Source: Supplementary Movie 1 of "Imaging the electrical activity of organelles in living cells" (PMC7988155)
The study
The authors adapt a hybrid voltage sensor to follow the membrane potential of organelles in cultured cells. EGFP is fused to the cytoplasmic end of the lysosomal membrane protein Lamp1. A non-fluorescent, negatively charged molecule, DPA, shifts across the membrane with voltage and dims EGFP more when it lies closer to it.

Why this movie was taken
It belongs to the experiments estimating the resting potential of lysosomes. One cell expressing the sensor, incubated with DPA, is exposed to digitonin, a detergent that permeabilises membranes; it is added at frame 10 and, in this protocol, stays in the solution. The cell is probably HEK293 expressing Lamp1-EGFP, but the movie's legend does not say so. Single panel, widefield epifluorescence. Pseudocolour shows the fractional change in fluorescence (ΔF/F), not raw brightness; the colour bar runs from 0 (black, blue) to 255 (white), with no stated conversion to percent or millivolts. 300 frames; the methods give 10-20 frames per second for voltage imaging, but the interval for this movie is not stated. No clock or scale bar.

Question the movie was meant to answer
Does the sensor signal change after digitonin is added, and if so where in the cell, when and in which direction?

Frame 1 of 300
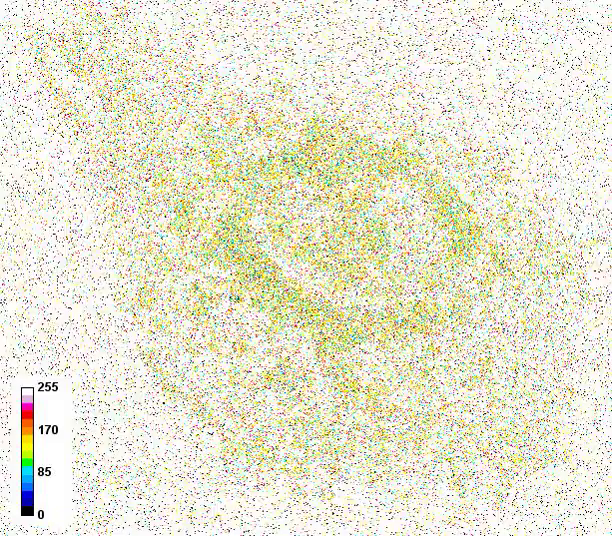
Lysosomes in this living cell hold a voltage across their limiting membrane: the V-ATPase pumps protons inward, which in other work drives the lumen positive relative to the cytosol, while ion channels and transporters leak compensating charge [PMC5147046]. Lamp1 spans that membrane and carries EGFP on its cytosolic end. DPA, being negative, should be drawn toward the luminal face at rest, leaving EGFP relatively unquenched. Digitonin binds membrane cholesterol and makes membranes leaky; if it collapses the lysosomal potential, DPA should redistribute toward the cytosolic face and dim EGFP. Any Lamp1-EGFP at the plasma membrane would respond to that membrane's voltage too, and digitonin could also disturb DPA or the membrane itself.

Digitonin has not yet been added, so this is the untreated baseline. Sensor-bearing membrane probably crowds around the nucleus, since a band of mid-scale values encircles a rounder central area, with weaker patches extending into the outer cytoplasm. That pattern more likely marks where EGFP is abundant enough for a stable ΔF/F than a voltage difference, because the unlabelled surroundings saturate almost entirely at the top of the scale. Individual lysosomes are not resolved, and one frame cannot show their resting voltage or any change in it.

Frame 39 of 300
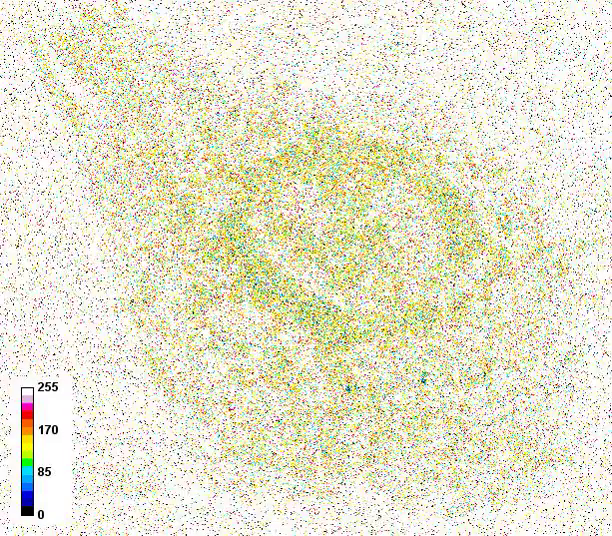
Most of the sensor-bearing membrane has not yet responded, although digitonin was added 29 frames ago. The perinuclear band and outer cytoplasm stay mid-range. A slight step down at frame 21 does reach the whole cell, but it also touches the empty surroundings and recurs at the same frame in the rapamycin-treated cell of the companion movie, so it probably comes from how the baseline was computed rather than from a cell-wide loss of voltage. A lag is plausible: digitonin must reach the cell, insert into the cholesterol-rich plasma membrane and pass inward before it can permeabilise lysosomes. The plasma membrane shows no clear response, so the order of permeabilisation cannot be read.

The exceptions are local. Two small spots in the cytoplasm just outside the perinuclear band begin to drop at about frame 24, deepen to frame 39 and stay in nearly the same places, and a weaker fall starts along one side of the band from about frame 35. They could be single lysosomes or small clusters that depolarised early, letting DPA move to the cytosolic face and quench EGFP. Equally, bright lysosomes may have moved away from their baseline positions, leaving apparent dimming behind. Spread to neighbouring membrane would favour a digitonin effect.

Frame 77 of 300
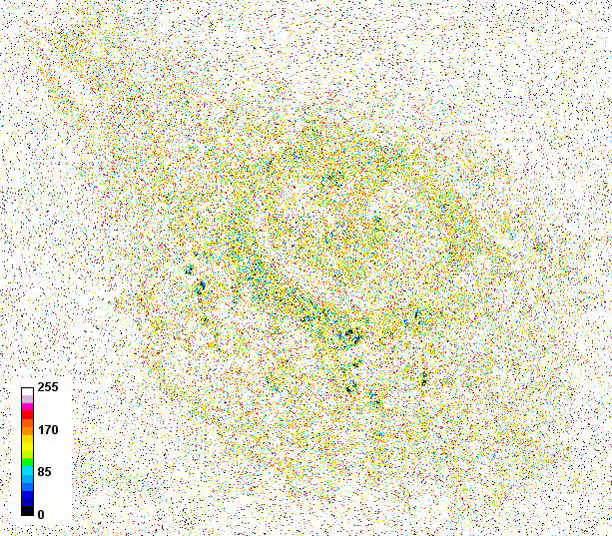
Digitonin is now probably reaching lysosomes, which seem to respond one by one or in small groups rather than all together. The two early low-ΔF/F spots level off by about frame 45 and persist. The fall that began along one side of the perinuclear band deepens, the band's corner follows from about frame 54, and foci appear in the cytoplasm beside it. By frame 77 that side carries several dark foci, with fainter ones over the far part of the nuclear region that build from about frame 50. One pair farther out in the cytoplasm is intermittent, so some lysosomes may still be moving in and out of place.

This spread favours a digitonin effect over a few displaced organelles. The direction fits lysosomes losing their lumen-positive voltage, so that DPA moves to the cytosolic face and quenches EGFP. Protons leaking from acidic lysosomes could also dim EGFP locally. The outer cytoplasm and cell edge stay near mid-scale, which argues against a uniform bleaching or plasma-membrane response, although diffuse, noisy signal could hide a small one.

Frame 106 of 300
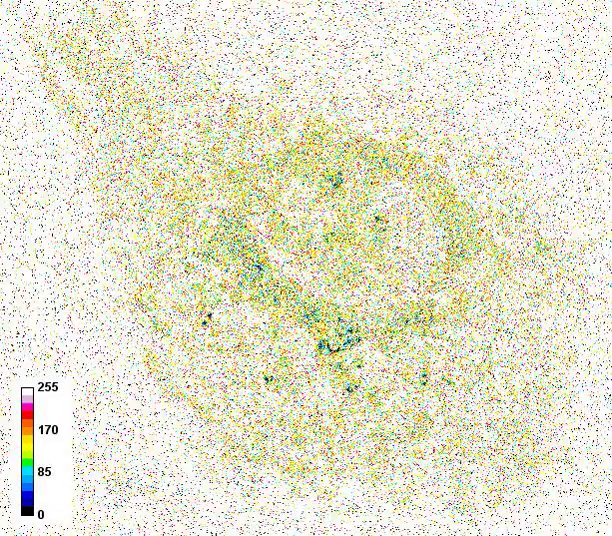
The lysosomal response is now deepening around its first sites and gaining a few new ones, not spreading evenly through the cell; the dimmed area roughly doubles from frame 77 to frame 106. At the corner of the perinuclear band, the first low-ΔF/F focus holds while a second site beside it falls steeply from about frame 85, giving a curved group of foci that is strong at frame 106. This could reflect neighbouring lysosomes losing their voltage in turn as digitonin accumulates in their membranes, with DPA quenching more of their EGFP. A cluster shifting off its baseline position could leave a similar crescent.

Foci over the nuclear region and in the nearby cytoplasm largely hold their places, and others emerge in the cytoplasm beside the band. Such persistence fits a lasting leak better than brief voltage fluctuations. Not all sites hold: the intermittent outer pair disappears by about frame 85, while low signal remains a short distance away, and one focus on the affected side near the corner reverses by about frame 90 as others on that side deepen. Organelle movement therefore still contributes. The outer cytoplasm remains near mid-scale: there is still no cell-wide response.

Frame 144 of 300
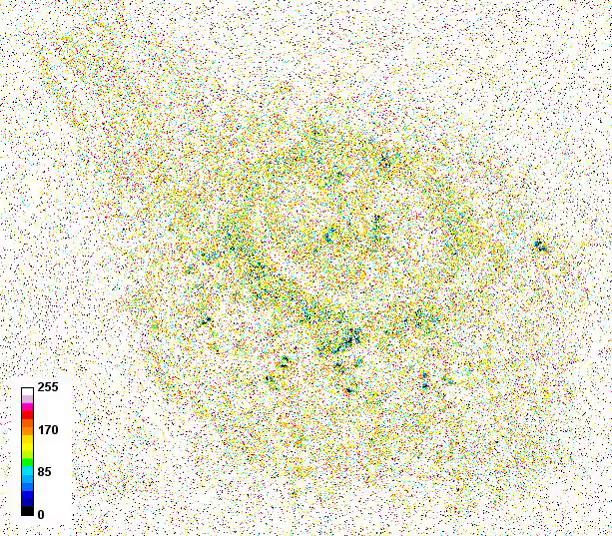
More lysosomes, or small groups of them, are now joining the response in separate parts of the cell, while part of the earlier one reverses. A low-ΔF/F focus over the middle of the nuclear region, rising faintly since about frame 70, strengthens from about frame 110 and levels off by about frame 130. Another at the far cell periphery appears around frame 122 and is strong by frame 144, and a weaker one builds gradually along the previously quieter side of the perinuclear band. Such scattered, staggered onsets fit each organelle becoming leaky when enough digitonin has reached its membrane, with DPA then quenching its EGFP.

The crescent at the band's corner complicates this. It stays deep until about frame 131, then one end loses about half its depth while the other persists. A lasting leak should not restore EGFP fluorescence, so lysosomes there have probably shifted position, which weakens the reading of the crescent as purely successive depolarisation. Two other sites are similarly brief: foci in the cytoplasm beside the band deepen near frame 120 and are largely gone by frame 138, and one along the neighbouring side deepens at about frames 112 to 125 and has returned to near baseline by frame 131. The outer cytoplasm still shows no uniform drop.

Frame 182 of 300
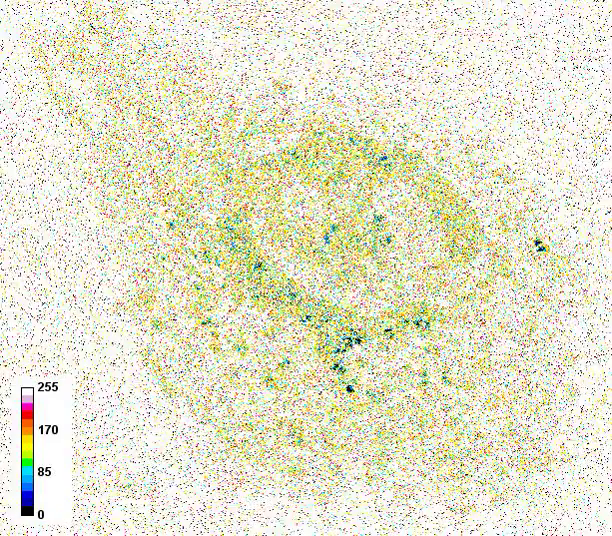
The lysosomal response is now consolidating around the nucleus, with more organelles, or small groups, joining those already dimmed. Along the affected side of the perinuclear band a discrete low-ΔF/F focus, present weakly since about frame 106, strengthens by frame 157 and holds, and the neighbouring side resolves into a row of foci by frame 169. From the corner between them, low signal now extends into the cytoplasm as a chain. It ends at one of the two earliest spots, which had stayed level for more than 100 frames and now deepens again from about frame 170. A second step there fits one lysosome leaking further, or another leaking beside it. Persistent, staggered dimming fits lysosomes losing their voltage one after another while digitonin remains in the solution.

Not every focus can be read that way. The cytoplasmic site beside the band that faded by frame 138 is very deep again at frame 150 and gone by about frame 165, and several cytoplasmic foci weaken by frame 182. Lysosomes moving off and back onto their baseline positions probably explain these reversals. The far-peripheral focus persists, while the outer cytoplasm stays near mid-scale, so the response remains punctate rather than cell-wide.

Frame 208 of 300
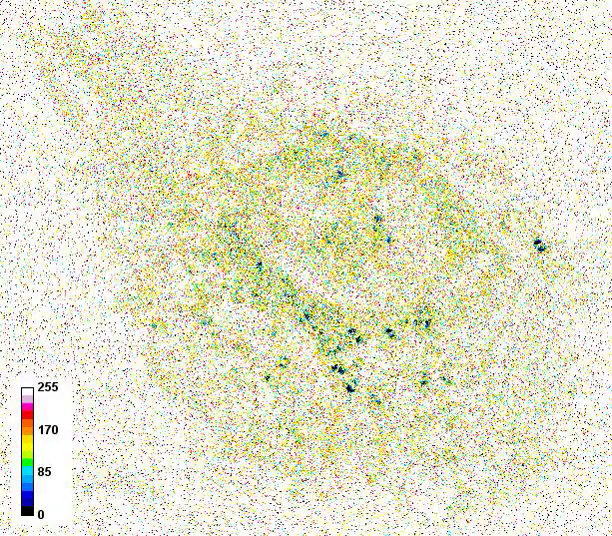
Lysosomes near the corner of the perinuclear band are settling into a lasting dimmed state, and the response is deepening there more than it is recruiting new sites. In the chain running from the corner into the cytoplasm, the middle focus becomes a very low ΔF/F pair by about frame 195. A focus along the neighbouring side of the band darkens over the same period, and both hold to frame 208. The end of the chain and the far-peripheral focus also persist. This fits organelles that have already lost voltage staying leaky in digitonin, with DPA held near the EGFP side, although proton leak could contribute.

The foci over the nuclear region also hold, flickering from frame to frame without a lasting loss. A small one near the band's far side, which had faded by about frame 150, returns by about frame 200; lysosome movement, or a shift in focus, probably explains that better than voltage recovering and being lost again. The outer cytoplasm remains near mid-scale.

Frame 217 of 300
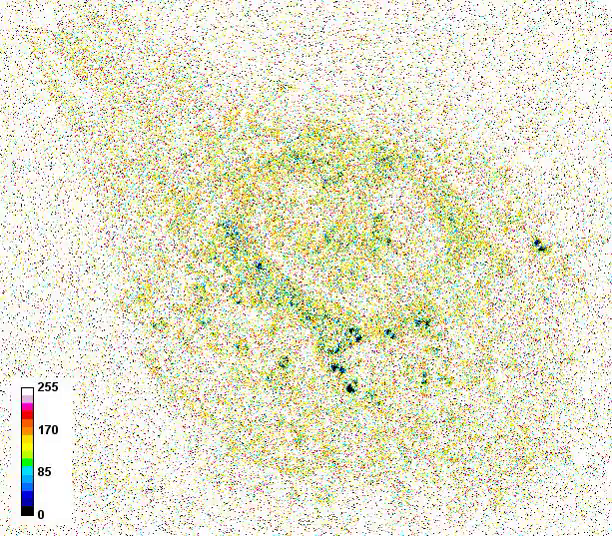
The dimmed lysosomes hold their state over these nine frames, and the total dimmed area does not grow. The chain from the corner of the perinuclear band, the foci along the neighbouring side, those over the nuclear region and the far-peripheral focus stay at low ΔF/F in the same places, with only the end of the chain deepening slightly. Such stability fits membranes that remain leaky while digitonin is present, with DPA still quenching EGFP, and it argues against brief voltage fluctuations at these sites.

Several foci, seen across these frames, are two dark lobes flanking a lighter gap, including the far-peripheral one and the middle of the chain. They could be opposite edges of one lysosome or two neighbouring lysosomes. The far end of the affected side also looks slightly lower in frames 215 and 217, possibly as more lysosomes there become leaky, but the change is too small to count as a new onset. Displacement remains hard to exclude even for stable foci, because a lysosome brightening its new position would be lost where the surroundings already saturate the scale.

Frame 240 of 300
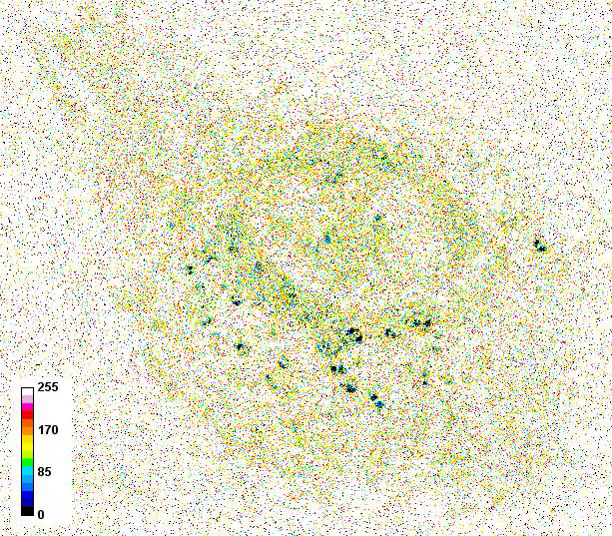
More lysosomes in the cytoplasm are now joining the response, and the chain running out from the corner of the perinuclear band is lengthening; the dimmed area grows by about 40% in these 23 frames. A weak signal just beyond the chain's former end strengthens from about frame 225 into a low-ΔF/F pair by frame 240. Several foci in the cytoplasm beside the affected side of the band, faint or intermittent at first, become distinct between about frames 220 and 230, and the outermost is very low by frame 240. Organelles newly made leaky by digitonin would dim this way, as DPA moves toward their EGFP. Lysosomes shifting along a track could also extend the chain, and the outermost site has already come and gone more than once.

The corner, neighbouring-side and far-peripheral foci persist, the first two deepening somewhat, which fits a lasting leak. The affected side of the band is mixed: its far end and one older focus ease slightly toward mid-scale, while sites nearer the corner keep deepening, so the side as a whole does not recover. The outer cytoplasm still shows no uniform dimming.

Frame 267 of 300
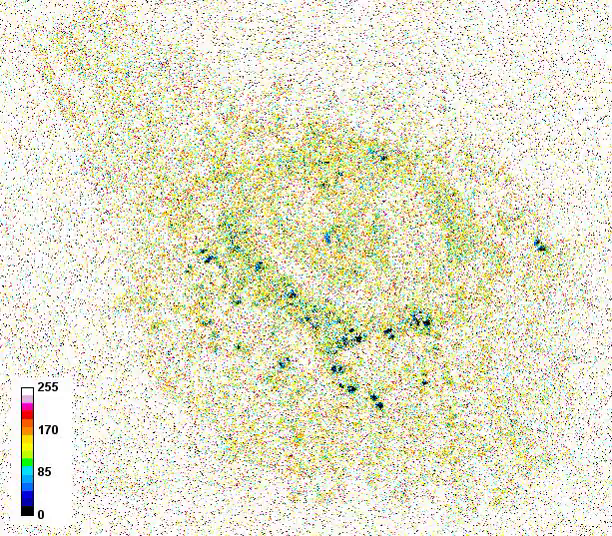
Lysosomes along the affected side of the perinuclear band are probably now dimming as individual organelles. That side falls further from about frame 245 and resolves into discrete low-ΔF/F foci, which are clear by frames 258 to 267. The end of the neighbouring side also broadens into a cluster of foci from about frame 253. Local loss of voltage, with DPA quenching more EGFP, fits both changes.

Several cytoplasmic lysosomes that seemed newly recruited do not hold their full depth: foci beside the band ease, and the outermost peaks near frame 250 and has lost about a third of its depth by frame 267. One focus over the nuclear region also fades over these frames. The outermost site's inner neighbour keeps deepening to about frame 258 and persists, so organelles may be shifting position there. The extended chain, corner and far-peripheral focus stay low, favouring a lasting leak at those sites, while the outer cytoplasm still shows no uniform dimming.

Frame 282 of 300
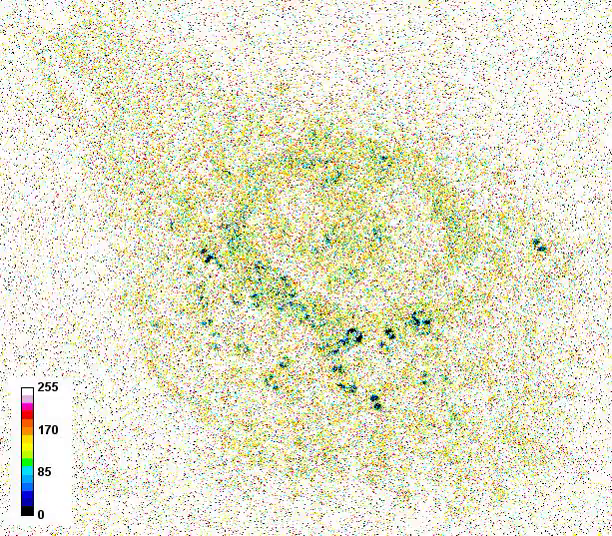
Lysosomes along the affected side of the perinuclear band now dim as a broader group. The discrete foci there blur by about frame 277 into a wider patch of low ΔF/F, which persists to frame 282, as sites between them and one at the band's outer edge start to fall from about frame 275. More neighbouring lysosomes losing voltage, with DPA quenching their EGFP, would widen the signal this way, but small movements or a focus shift would also blur it, so this does not settle how far individual organelles have leaked.

Other sites remain dimmed: the neighbouring-side foci, the end of the chain, the inner cytoplasmic focus and the far-peripheral one. At the corner, the foci join into a deeper arch by frame 282, while the middle of the chain weakens. The outermost cytoplasmic site beside the band weakens further and then levels off at less than half its peak, and a fainter group begins to build farther along in the cytoplasm near the chain, so individual lysosomes there are not all changing in the same direction. The outer cytoplasm still shows no uniform dimming.

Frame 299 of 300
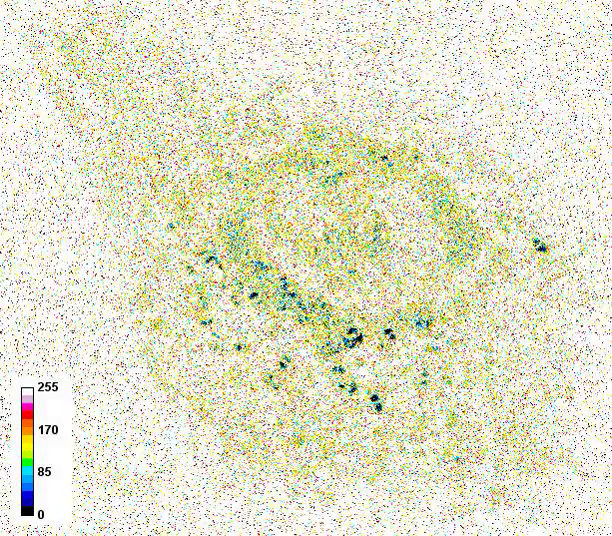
The lysosomal response ends as a patchy one: most sites remain dimmed or deepen, while a few partly reverse. At the corner of the perinuclear band, the arch of low ΔF/F fills out by frame 299 into two deep foci joined by weaker signal around a lighter gap, and the end of the chain and the far-peripheral focus persist. The affected side separates again into discrete foci, and the one at its outer edge keeps deepening and is prominent from about frame 288. Continued leak in digitonin, with DPA quenching EGFP, explains the lasting sites best, though proton leak or displacement remains possible.

The cluster at the end of the neighbouring side loses about a quarter of its depth from frame 288, and the inner cytoplasmic focus weakens slightly by frame 299; movement or focus is likelier than repolarisation. Overall, the signal falls after digitonin, first locally and then at more perinuclear and cytoplasmic sites, and the dimmed area has grown through almost the whole recording without uniform dimming of the outer cytoplasm. This movie alone cannot convert that fall into a resting voltage.

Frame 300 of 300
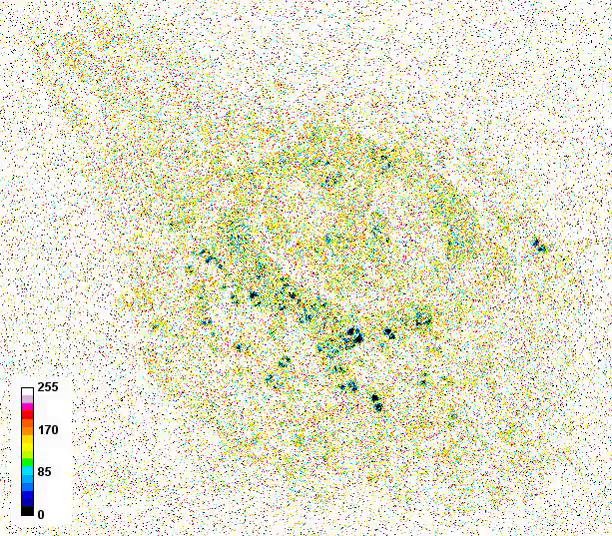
Lysosomes do not visibly change state across this single frame, which is too short an interval to separate a new leak from frame-to-frame noise. The end of the chain, the far-peripheral site, the focus beside the corner and the one at the outer edge of the affected side all keep low ΔF/F in the same places. That fits membranes still leaky in digitonin, with DPA quenching their EGFP, though displacement from baseline positions would also persist from one frame to the next.

The corner of the perinuclear band still reads as two adjoining deep foci around a lighter gap, with weaker signal beside them, and whether these are two lysosomes or opposite edges of one cannot be told. The low values over the nuclear region are faint in this frame alone, but they sit where foci have lasted for most of the recording. The outer cytoplasm still shows no uniform dimming, so the recording ends with a punctate response.

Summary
Lysosomes hold a voltage across their membrane, thought from other work to be lumen-positive at rest. DPA should then sit away from EGFP on the cytosolic end of Lamp1; losing the voltage would bring it closer and quench EGFP. Before digitonin, the sensor's mid-scale signal formed a perinuclear band with weaker cytoplasmic patches. Digitonin entered at frame 10. Two small cytoplasmic spots began to dim at about frame 24, one side of the band followed from about frame 35, and foci over the nuclear region and the band's corner from about frame 50. A far-peripheral focus appeared near frame 122 and lasted to the end. A chain of foci grew from the band's corner into the cytoplasm by frame 182 and lengthened by frame 240. The dimmed area grew through almost the whole recording, roughly eightfold from frame 77 to the end. Most sites held while a few faded or came and went, so lysosome movement or focus probably contributed. By frame 300 the dimming remained punctate, without uniform dimming of the outer cytoplasm. Gradual permeabilisation, organelle by organelle, is the likeliest explanation, though not proven.

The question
Partly. The signal changes after digitonin, and the visible change is a fall in ΔF/F. It begins locally at about frame 24, spreads from about frame 35, and is clear at frames 106, 208, 267 and 300 compared with frame 1. It is concentrated along one side and the corner of the perinuclear band and in the adjacent cytoplasm, with weaker foci over the nuclear region and the far side, and one lasting peripheral site. A slight step at frame 21 across the whole field is probably a baseline effect, because the companion rapamycin movie has it at the same frame. The direction fits lysosomal depolarisation. The movie cannot separate this from proton leak, changed DPA partitioning or displacement of bright organelles; no matching rise was found beside the falling foci, but rises would be hidden where the scale saturates. It also has no untreated or DPA-free control. The rapamycin-treated cell develops similar staggered foci, so the pattern is not unique to digitonin. That treatment is not a negative control either: rapamycin opens lysosomal TRPML1 [PMC6528971], whose cation efflux depolarises the lysosome [PMC5147046]. The movie gives no resting voltage, and without a stated interval, delays can be given only in frames.

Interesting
1. Lysosomes respond at very different times: early foci near frame 24, the far-peripheral one near 122, the chain's end near 225, one at the band's outer edge near 275. Several fall mostly within about 20 to 25 frames, and one early spot falls in two steps more than 100 frames apart. Membrane cholesterol or digitonin access may differ between organelles; in cholesterol-containing vesicles digitonin opens lasting pores in an all-or-none way [PMC6332127]. I am fairly sure of the staggering, unsure of its cause. Tracking single lysosomes with a cholesterol probe and graded digitonin would test it.

2. The perinuclear band responds unequally: one side and the corner dim strongly, while much of the opposite side stays mid-scale despite sensor signal, with only weaker foci on part of it. That side may hold fewer lysosomes, or Lamp1-EGFP in other membranes. Confidence is moderate. A lysosomal dye, a Golgi marker and confocal sections would distinguish these.

3. Many late foci are close pairs of dark lobes flanking a lighter gap, spaced alike at about one-twentieth of the nuclear region's width. Many share a similar slant, but others lie at quite different angles, so a single shift of the whole cell does not explain them all. They could be opposite edges of one lysosome, dimming at its limiting membrane, or the trace of an organelle that swelled, moved or changed focus since the baseline. Confidence is low. Raw images, a voltage-insensitive lysosomal marker, and controls without DPA or digitonin would test it.

